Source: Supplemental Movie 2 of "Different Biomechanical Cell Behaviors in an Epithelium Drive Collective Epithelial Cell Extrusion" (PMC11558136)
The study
The authors mix epithelial cells that differ in their level of the polarity protein aPKCi, or in their mechanical properties, and film how the cells arrange themselves in a flat layer.

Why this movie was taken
It is the control for a matching movie of cells expressing GFP-aPKCi. Wild-type MDCKII cells (dog kidney epithelium, unlabelled) are mixed 50:50 with MDCKII cells expressing GFP-CAAX, a plasma membrane reporter, and grown as a monolayer on glass. Left panel: phase contrast, showing all cells. Right panel: GFP fluorescence in grey, showing only the GFP-expressing cells. The panels appear to show the same field. One frame every 10 min; no clock is printed, and the time after seeding at which filming starts is not stated. Scale bar 100 µm. The file was identified from its caption; the matching GFP-aPKCi movie has the same layout, and the frames carry no label that tells the two apart.

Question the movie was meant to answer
How do the GFP-expressing cells and the unlabelled wild-type cells arrange themselves relative to each other over time, and does any cell leave the layer?

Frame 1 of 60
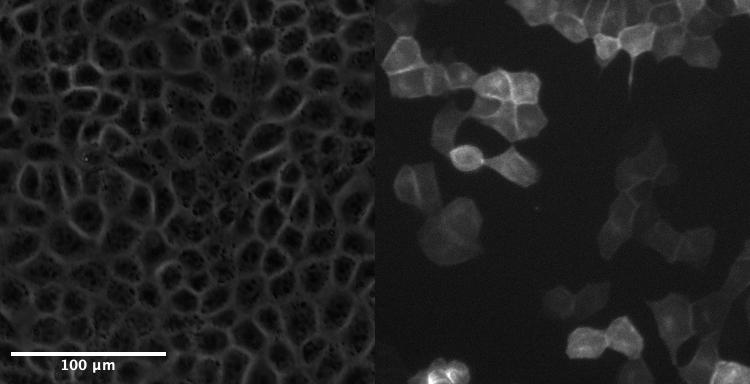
The MDCKII cells already form a closed epithelial sheet: phase contrast shows polygons packed border to border with no open gaps. In such a layer, E-cadherin junctions couple each cell's actomyosin cortex to its neighbours' and tight junctions seal the sheet. Cells can still swap neighbours, crawl using basal protrusions, divide, or be squeezed out by extrusion. GFP-CAAX, anchored to the inner leaflet of the plasma membrane by its lipid tail, should mark cells without altering polarity or contractility. The mixture therefore tests the baseline: do mechanically matched cells stay mingled, sort or leave when nothing but a label distinguishes them?

The GFP cells currently sit in small groups, pairs and one larger patch among unlabelled neighbours. This patchiness may reflect daughters staying together or uneven seeding, so it is not evidence of sorting. Shared borders are brightest where two labelled membranes abut, and brightness differs between cells, probably through variable expression. Boundaries with wild-type cells are irregular: one GFP cell curves around unlabelled space, and another in the large patch extends a thin process among wild-type cells, suggesting mixing rather than a smooth, tense interface. One compact, bright GFP cell could be rounding for division, beginning to extrude, or simply small; later frames must decide.

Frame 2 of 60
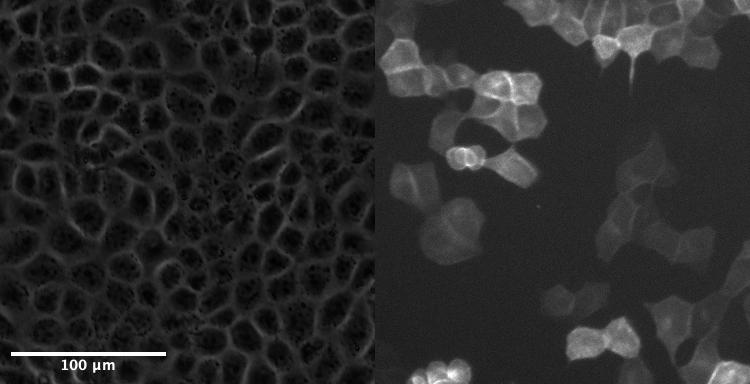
The compact GFP cell has changed shape within ten minutes, from a smooth oval to a cluster of two or three rounded lobes with bright membrane between or over them. Cytokinesis is one explanation: an actomyosin ring can pinch a rounded cell within minutes, leaving membrane-lined daughters side by side. However, the apparent third, overlapping lobe also fits cortical blebbing, as in a dying or extruding cell. Two daughters that flatten back into the sheet would support division; shrinkage or lifting would support loss. The bright GFP group at the lower edge also looks more lobed, but it is cut off, so its fate is unclear.

Elsewhere the sheet barely rearranges. GFP patches keep the same neighbours, and the thin process among wild-type cells persists at similar length, so it is not a fleeting protrusion. Junctions probably hold cells in place on this timescale. The general brightening includes the background, so it does not indicate increased GFP-CAAX expression.

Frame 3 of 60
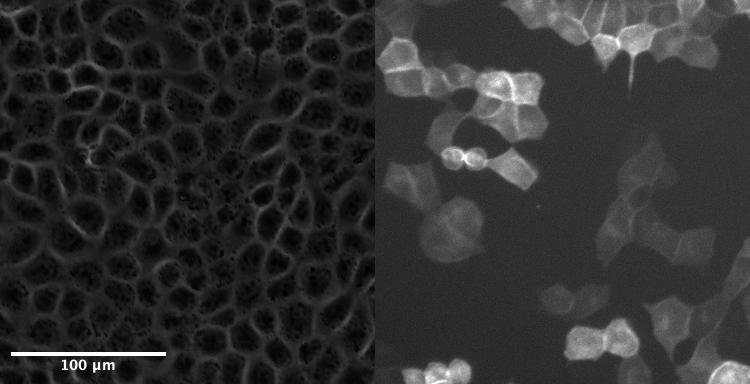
The compact GFP cell is most likely finishing cytokinesis: its overlapping lobes have resolved into two nearly equal spheres joined by a narrow, bright neck. A contractile actomyosin ring would draw the membrane inward like this, and GFP-CAAX looks brightest at the neck because membrane from both daughters converges there. The apparent third lobe in the previous note was therefore probably overlap between separating daughters, since cortical blebbing would rarely leave two matched spheres. The daughters lie side by side, as expected when the spindle is oriented in the plane of the sheet, which would keep both in the layer. They are still round, though, so reintegration is not yet shown.

This division places two GFP cells next to each other, a simple way for labelled patches to grow without sorting. Elsewhere the GFP groups keep their neighbours and the thin process persists, with no clear loss from the layer.

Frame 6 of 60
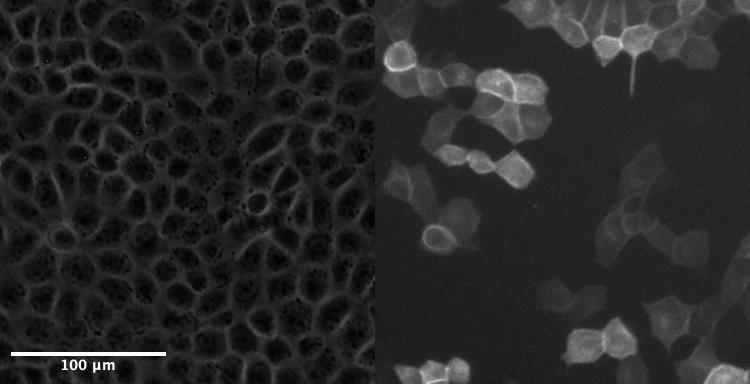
The two daughters are settling back into the sheet, which supports division over loss. Over 30 minutes they change from tight spheres to tapered ovals that remain end to end between their GFP neighbours. After mitosis, relaxing cortical tension and renewed spreading on substrate and neighbours would produce this. They are still narrow, so respreading is incomplete.

Two more GFP cells have meanwhile rounded up, one in the upper-left chain and one from the dim pair below the daughters. Both were still polygonal or flattened 20 minutes ago and rounded within about ten minutes, then held that shape. This speed fits mitotic entry, when RhoA-driven cortical actomyosin and osmotic pressure make the cell round. Their brighter GFP-CAAX rims probably reflect taller, edge-on membrane rather than new expression. Early extrusion remains possible until they divide or disappear.

A very dim cell in the right-hand GFP group is further along: it rounds up with a sharp rim within 20 minutes and is now elongated and lobed, so it is probably in cytokinesis. The unlabelled cell just above it has become a smooth circle in phase contrast, either rounding itself or being squeezed by its dividing neighbour. Patches otherwise keep their neighbours, and the thin process persists, so proliferation is outpacing rearrangement.

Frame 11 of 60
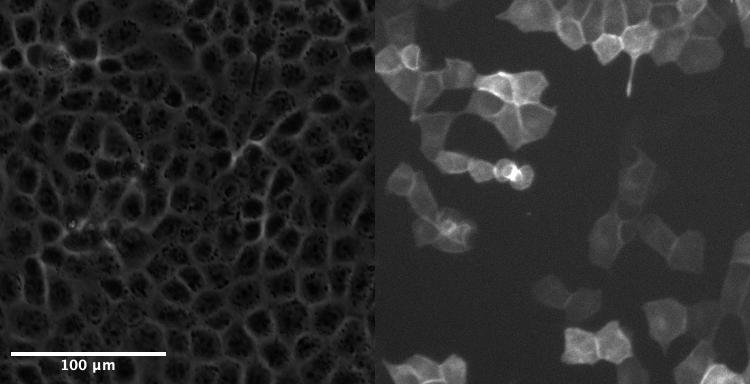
Both rounded GFP cells were dividing, which rules out early extrusion. The lower one becomes lobed within ten minutes, and the upper-left one resolves into two spheres ten minutes later. Two more GFP cells follow: the dim neighbour of the lower cell rounds up and then becomes lobed, while the polygonal cell beside the first daughters rounds, then splits into two bright-edged halves, all within about 30 minutes. That pace fits MDCK mitosis. The lower site is now a crowd of overlapping outlines, so its daughters cannot be counted and their reintegration is unproven.

The very dim cell in the right-hand group has finished dividing into two daughters, one of which now lies as a second small profile beneath the round unlabelled cell. That unlabelled cell has stayed a single compact profile for about 70 minutes, much longer than the rounding of the cells that divided, so it is probably compressed by its neighbours rather than in mitosis.

The first daughters have broadened and remain in the sheet. A GFP cell in the upper-left chain has extended a pointed corner to touch the GFP cell below, perhaps taking up space as neighbours rounded. This is local remodelling rather than sorting, and no cell has clearly left.

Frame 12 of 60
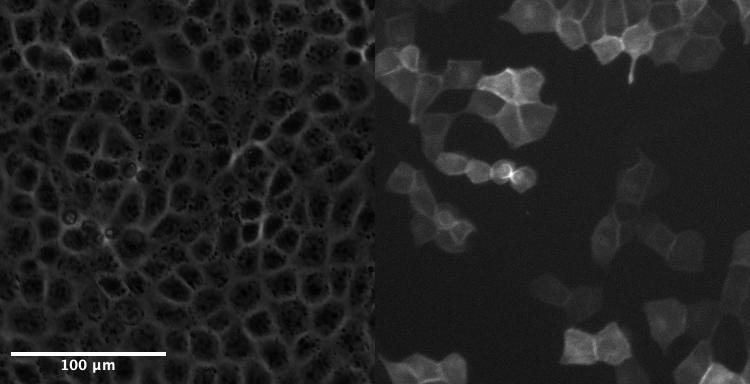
The most recent dividing pair at the end of the GFP chain is now completing separation. Its bright overlapping halves have become two distinct lobes meeting at a narrow, bright neck, consistent with late cytokinesis and a membrane-lined intercellular bridge. Both daughters stay in line with the chain, again suggesting division in the plane of the sheet. Smaller rings inside their outlines may be domed apical surfaces, so neither daughter is flat yet.

The crowded lower site is also resolving: one cell is still round while its neighbour has acquired angular borders, as expected if daughters are respreading at different times. Overlap still prevents a secure count.

The thin process from the large GFP patch has retracted by roughly 8 µm in ten minutes, in both phase contrast and GFP. It had been stable, so its grip among the wild-type cells has probably weakened, or actomyosin is pulling it in. Other GFP cells keep their neighbours, with no clear sorting or loss.

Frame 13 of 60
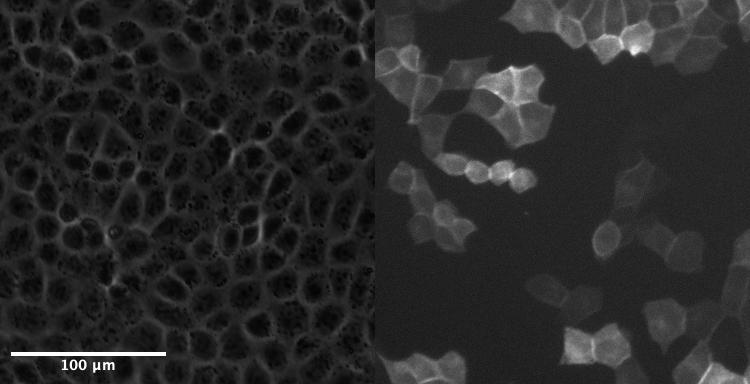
The large-patch GFP cell has now withdrawn its thin process completely. After pulling back about 8 µm in the previous interval, it takes in the remaining 15–20 µm within ten minutes, leaving a bright spot where the process joined the cell body. The dark strand in phase contrast disappears too, so this is real withdrawal. Release of the tip's adhesion followed by actomyosin recoil would explain the acceleration, and the spot is probably folded or piled-up membrane. The cell may be preparing to round for mitosis, but it has not done so yet.

In the dim group on the right, a tapered GFP cell has become a smooth oval with a sharper rim, matched by a new oval in phase contrast. This is probably mitotic entry.

The newest chain daughters have lost their inner rings but remain compact and in line. The lower crowd also overlaps less, consistent with daughters settling into the sheet. No cell has clearly left, and patches keep their neighbours.

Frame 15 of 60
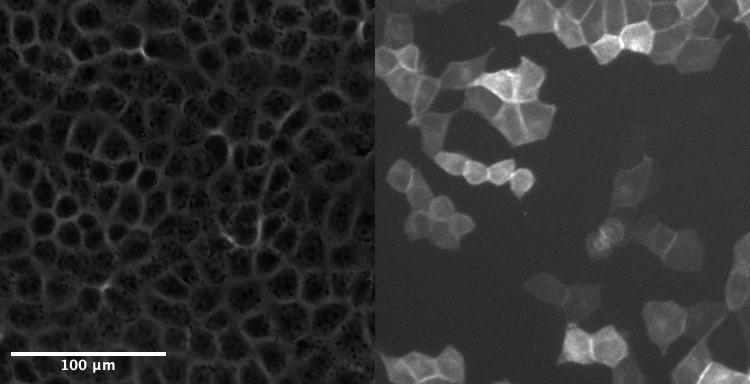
The oval GFP cell in the dim right-hand group has divided, confirming mitotic entry. It stays round for another ten minutes, then becomes two lobes with bright membrane between them, while new curved borders appear there in phase contrast. An actomyosin ring has probably just closed. The lobes still overlap, so reintegration is not yet shown.

The lower-left crowd is now countable: four compact GFP cells share borders and match four bordered profiles in phase contrast. This is the number expected from two divisions, with all daughters apparently kept in the layer. The chain's end daughter grows a pointed corner, suggesting it is beginning to respread.

The large-patch cell that withdrew its process has not rounded. Its bright spot has faded and it remains polygonal, so retraction was probably local remodelling rather than preparation for mitosis.

In the bright four-cell patch, the upper-right cell's free border turns ragged, then extends a corner among unlabelled neighbours, probably by actin-driven protrusion. The four cells stay joined, with no sorting or clear loss.

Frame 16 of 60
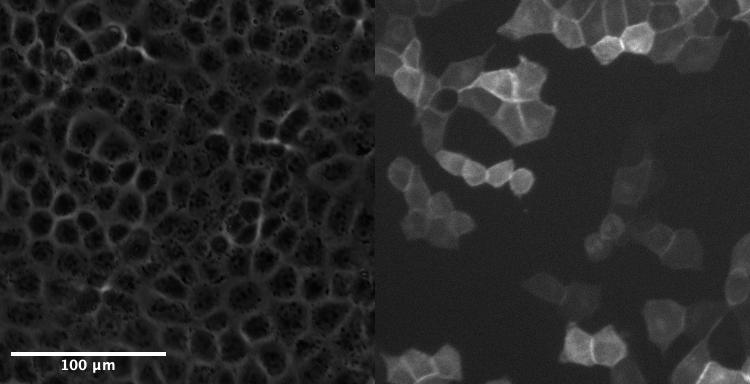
A wild-type cell is probably entering mitosis between the upper-left GFP chain and the bright patch. The unlabelled gap there was angular and becomes a circle within ten minutes, its outline traced by GFP-CAAX in the membranes of its labelled neighbours. A rounding cell with a stiffening cortex would reshape them this way. Phase contrast does not resolve it clearly, so early extrusion remains possible. The adjacent bright cell lengthens its tip by about 5 µm into a thin strand reaching the circle, perhaps drawn out by the junction they share.

Another unlabelled cell, beside the upper-left GFP group, narrows from an oval to a sharp-edged wedge in phase contrast while a bright GFP cell extends a point along its flank. It is being squeezed or is giving up its footprint, but the cause is not shown.

The right-hand pair now resolves into two rounded daughters as the bright overlap between them disappears, confirming separation; they have yet to flatten.

The chain's end daughter becomes rounder and its pointed corner narrows, so that corner was not the start of steady respreading. GFP cells otherwise keep their neighbours, and none has clearly left.

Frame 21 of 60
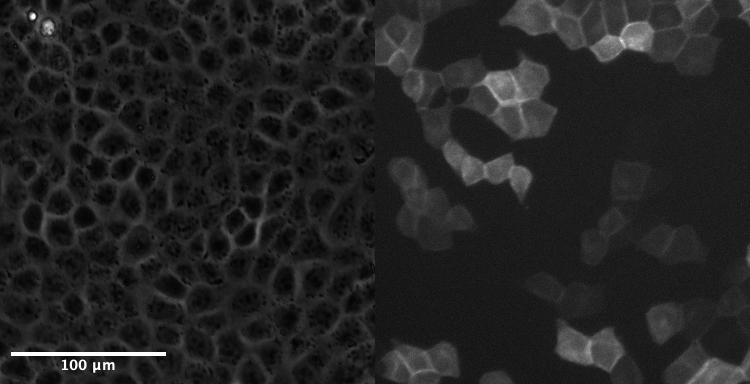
The suspected wild-type mitosis is confirmed: the circular unlabelled cell divides between its GFP neighbours. It stays round for ten minutes, then becomes two unlabelled lobes with labelled neighbour membrane drawn between them, as expected if junctions pull neighbours into the cytokinetic furrow. Both daughters then become angular and stay in plane. The GFP cell in the adjoining chain rounds up and splits into two within about 20 minutes, and the upper cell of the dim pair above the lower-left cluster rounds with a sharp rim, so both populations keep proliferating.

The first probable loss is a wild-type cell beside the upper-left GFP group. Its wedge-shaped profile vanishes from the sheet within ten minutes, and a refractile body with no clear GFP of its own takes its place. The body enlarges and breaks into several pieces over the next 30 minutes, then gathers into two, while labelled neighbours widen over the vacated spot. An apoptotic cell fragmenting as it is extruded would look like this, although nothing here reports death directly.

The right-hand daughters have become more angular, and the chain's end daughter is again extending a point. GFP patches remain irregular, without sorting.

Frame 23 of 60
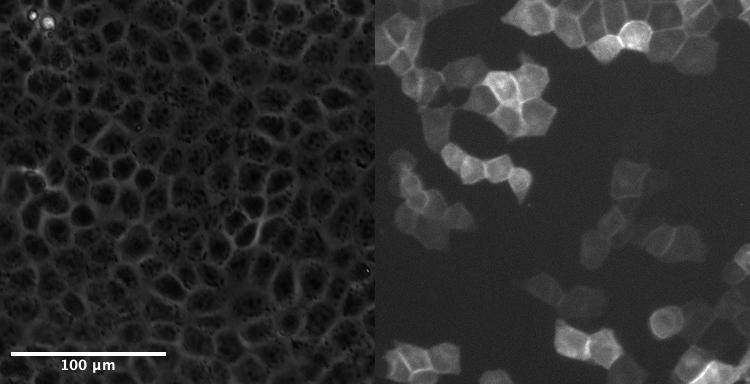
The upper GFP cell of the dim pair, just above the four-cell cluster at the lower left, is probably in cytokinesis. It had been round with a sharp rim; within ten minutes of frame 21 it gives way to two faint, blurred lobes on either side of a brighter junction, while borders there brighten and bend in phase contrast. Its partner in the pair has meanwhile become compact with a bright rim, as in earlier mitotic entries. The overlap resembles the crowd formed when the neighbouring cluster divided, so two daughters doming above the focal plane are more likely than extrusion, but neither has a settled border yet.

Proliferation continues among other GFP cells. The angular cell at the lower right becomes smooth and round within ten minutes and stays so. The bright large-patch cell only smooths its upper corner: its outline in phase contrast stays polygonal and its area stays near 340 µm², which fits a relaxing junction better than mitotic rounding.

The refractile remnants at the upper left persist as two compact bodies, as expected if the pieces of the extruded cell stay on the sheet. The other GFP groups largely keep their neighbours, so there is still no sorting.

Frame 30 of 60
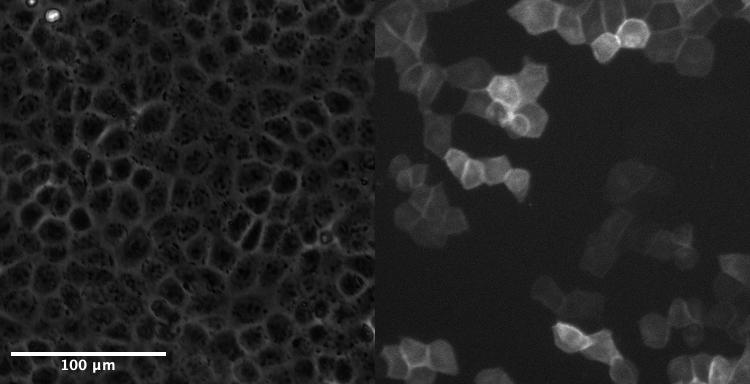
The dim pair above the lower-left cluster becomes four cells, so two divisions have added cells without a loss. The second cell of the pair pinches within ten minutes of frame 23, with GFP-CAAX brightest at the neck and small refractile profiles on either side. Over the next hour the overlapping circles resolve into a rounded cell, two cells sharing a border and a fourth wedged against the cluster, and phase contrast shows small bordered profiles there.

Proliferation continues. The round GFP cell at the lower right becomes lobed within 20 minutes of frame 23, then turns angular among its neighbours; a dimmer cell beside it rounds and then splits into two dark profiles, and bright cells at the lower-right edge round and become lobed together. In the bright four-cell patch, one cell rounds, holds for at least ten minutes, then pinches into two small spheres with GFP-CAAX and a small bright ring concentrated between them. The bright large-patch cell stays compact without dividing and keeps a polygonal profile, so it is probably not mitotic.

The new daughters enlarge existing patches, whose borders stay irregular. Labelled and unlabelled cells remain interleaved, without clear sorting. The general dimming affects the background as well, so it is not reporter loss.

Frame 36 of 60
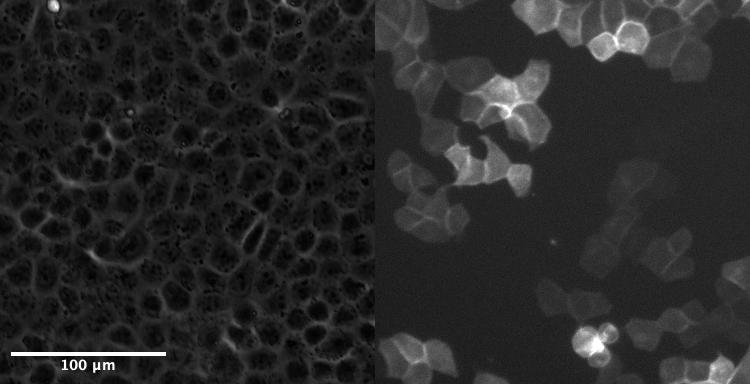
Mitosis spreads to the bright GFP pair near the lower edge. The first cell rounds within 20 minutes of frame 30 and is still one sphere; its neighbour follows 10–20 minutes later, then probably divides into two smaller spheres. GFP-CAAX is brightest where these membranes converge, but overlap makes the parentage uncertain and extrusion is not yet excluded.

A wild-type cell divides against the GFP chain and deforms it. Over the last 30 minutes, the chain's free borders become concave, leaving horn-like corners, while a dark unlabelled oval in the upper notch splits within ten minutes into two small profiles with a bright cleft between them. The daughters press in while shared junctions probably hold the corners. The interface is therefore interlocking rather than smoothing, against sorting.

In the four-cell patch, the two spherical daughters flatten back into the sheet, but a compact GFP-CAAX body about 4–6 µm across stays where they met and becomes refractile in phase contrast. It is probably a membrane-bound fragment shed at division or from a dying cell, since both daughters are still present. The dim right-hand group has regained angular borders, supporting division there. The bright large-patch cell remains undivided.

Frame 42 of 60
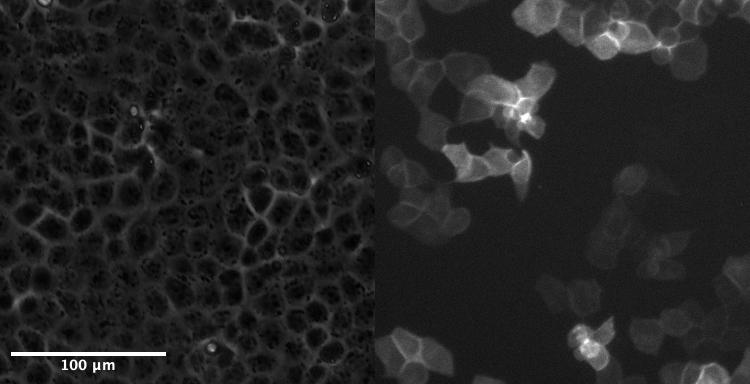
Another GFP cell in the bright four-cell patch divides. It lengthens its free corner for about 30 minutes, rounds up within the next ten, then breaks into small lobes around an intense GFP-CAAX spot, probably converging cytokinetic membranes, so a protruding corner did not mean it was migrating away. The compact, refractile GFP body beside it persists. Two large-patch cells also divide: the one above the bright cell rounds and then splits, and the dim one on its other side rounds and pinches into two lobes around a bright neck. A dim right-hand cell also rounds and becomes lobed; the cell above it rounds later and is still undivided.

At the lower edge, the two small spheres become angular, supporting division. Their round neighbour turns lobed only after about 100 minutes as a sphere, against 10–30 minutes in most other divisions, so its mitosis was probably delayed. A refractile body now overlies this cluster in phase contrast, so cytokinesis is likely but death or settled debris remains possible.

The GFP chain's upper horn shortens while its end cell tapers and curls a thin rim around a new circular unlabelled gap, probably a wild-type cell rounding or wedging in. Interfaces remain interlocked, without sorting or confirmed loss of a labelled cell.

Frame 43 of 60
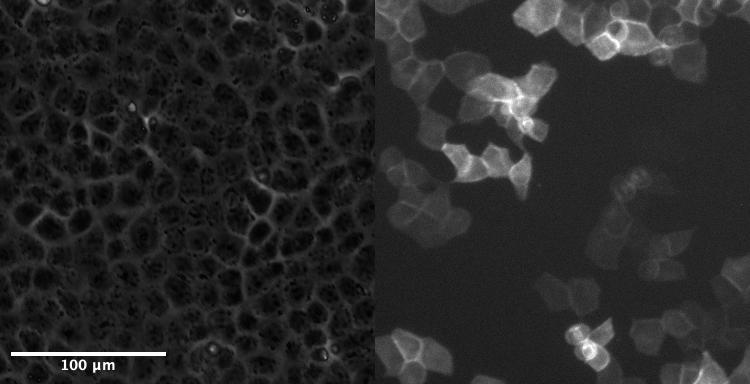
The dim right-hand GFP cell that rounded late is now dividing. Within ten minutes its smooth oval becomes two or more overlapping lobes crossed by brighter GFP-CAAX bands, and the round profile in phase contrast gives way to a small refractile body. Cytokinetic membrane converging between daughters would explain this, but the bands are multiple and blurred, so blebbing is not excluded until two daughters settle.

In the four-cell patch, the intense GFP-CAAX spot opens into a small bright-rimmed ring between neighbours. This is probably a domed daughter or membrane bleb, and it does not yet settle the daughter count.

The GFP chain's end cell loses its curled rim and broadens up to its tip, while the unlabelled gap beside it turns from a circle into an angular notch. The wild-type cell there has probably relaxed or divided, although no daughters are resolved. A dim GFP cell of the patch now tapers to this tip, bringing the two groups close without evidence of sorting. No loss is confirmed.

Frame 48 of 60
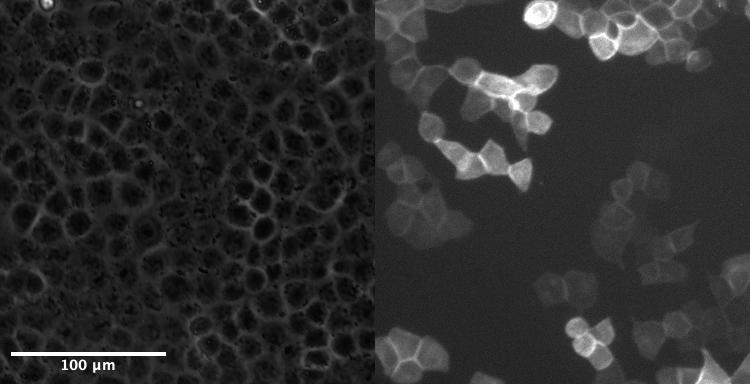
Mitosis continues along the edges of GFP groups. A large-patch cell goes from polygonal to an intensely bright sphere within about 20 minutes, probably as its taller membranes stack in the light path. The dim cell at that patch's far end rounds within 20 minutes, then pinches into two lobes around a bright spot 20–30 minutes later. Two dim cells beside the upper-left groups also round up but remain undivided. One draws the chain's horn out toward it through a bright contact point, so a shared junction probably pulls the neighbour as the cell shrinks its footprint.

The lower-edge cluster settles into four bordered GFP cells and its overlying refractile body disappears, supporting division over death. The dim right-hand lobes also become separate cells, making blebbing unlikely. In the four-cell patch, the bright ring flattens into one compact cell. The small GFP body beside it still coincides with a refractile spot in phase contrast, as it has for about two hours, so it is labelled material held on or between the cells rather than a shrinking daughter. Wild-type cells still interlock with GFP groups, without sorting or confirmed loss of a labelled cell.

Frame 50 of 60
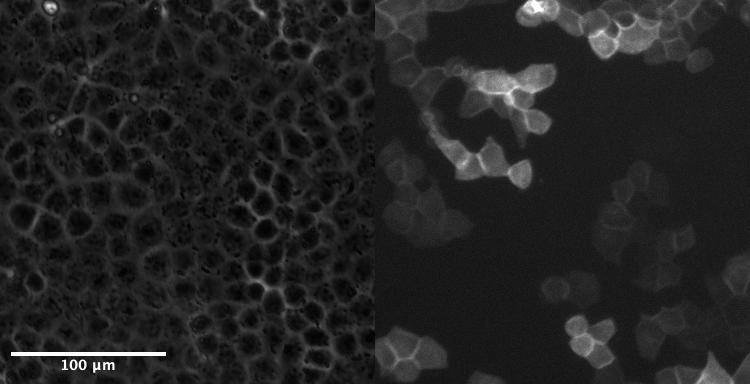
Two GFP cells beside the upper-left groups are probably in cytokinesis, though their fragmented look makes death a serious alternative. The cell joined to the chain's horn becomes two overlapping lobes within ten minutes with a bright band between them, then a granular strand; the other goes from a smooth circle to a row of tiny vesicles. Caspase-driven blebbing could fragment cells this way, but dividing cells also bleb as the ring closes, and earlier divisions in this sheet looked similar. In phase contrast, a small refractile ring lies at each end of the strand, as expected of two domed daughters; the second cell shows only refractile specks, so its outcome is less clear. Borders of surrounding cells converge on both sites, so neighbours are being pulled toward the furrows or closing beneath a lost cell.

The large-patch sphere stays whole for ten minutes, then forms overlapping lobes around intense GFP-CAAX, supporting division. A cell in the dim pair near the lower cluster rounds, probably entering mitosis. A round wild-type profile on the right gives way to smaller profiles separated by a bright cleft, probably a division. No labelled cell has clearly been lost, and the groups do not sort.

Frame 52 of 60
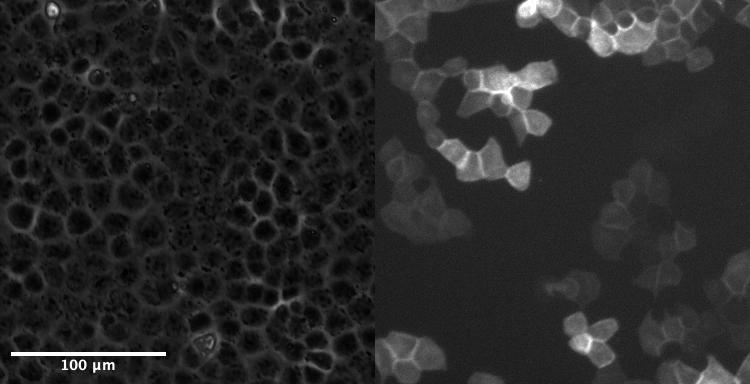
Both fragmented GFP cells beside the upper-left groups prove to be dividing. Within ten minutes the granular strand at the chain's horn resolves into two small ovals in line, matched by two dark bordered profiles in phase contrast. The other cell's vesicles give way to an oval and a rounder cell against the four-cell patch. The vesicles were probably cytokinetic blebs: in other dividing cells, cortical pressure is released this way during furrowing and the blebs then retract. The rounder daughter still coincides with a refractile ring, so its reintegration is unproven.

The rounded dim cell above the lower cluster shrinks into small lobes and specks, a pattern that now fits division as well as death. In the four-cell cluster below, a refractile, folded body appears as GFP-CAAX brightens between the cells; extrusion, division or overlying debris could explain it. The divisions bridge neighbouring GFP groups through added daughters, without visible sorting.

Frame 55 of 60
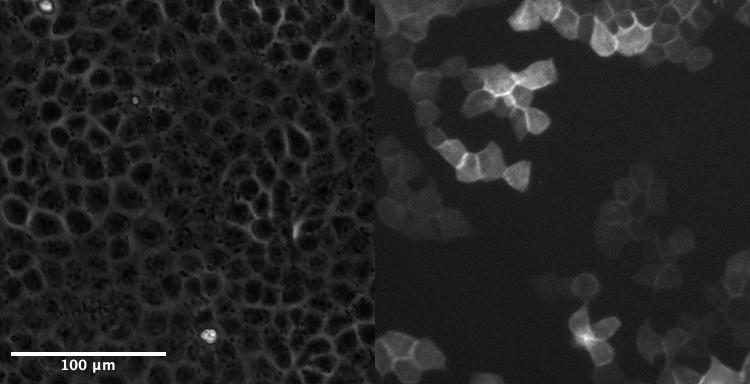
The lower four-cell GFP cluster is probably extruding one of its cells, now the strongest case of labelled-cell loss. Within ten minutes the brightest cell shrinks to a compact bright body; by frame 55 only a blurred GFP-CAAX glow remains where its neighbours meet. The overlying folded body in phase contrast contracts into a lobed, refractile mass, and the remaining cells taper toward it. Three cells remain clear where there were four, and no daughters have appeared, which argues against division. The lost cell is one of the two daughters of the mother that stayed round for about 100 minutes, so a faulty or delayed mitosis may have preceded its loss. In MDCK sheets, neighbours close the space beneath a dying cell with basal protrusions and actomyosin cables [PMC7810754]; here detachment is not seen and death is not shown directly.

The rounder daughter by the upper patch has lost its refractile ring and become a dim, bordered cell, supporting reintegration. In the dim pair, the fragmented cell reforms faint lobes beside a newly round neighbour, leaving its division unresolved. One probable labelled loss, after an earlier probable wild-type one, shows neither selective elimination nor sorting; the other groups stay interlocked with wild-type cells.

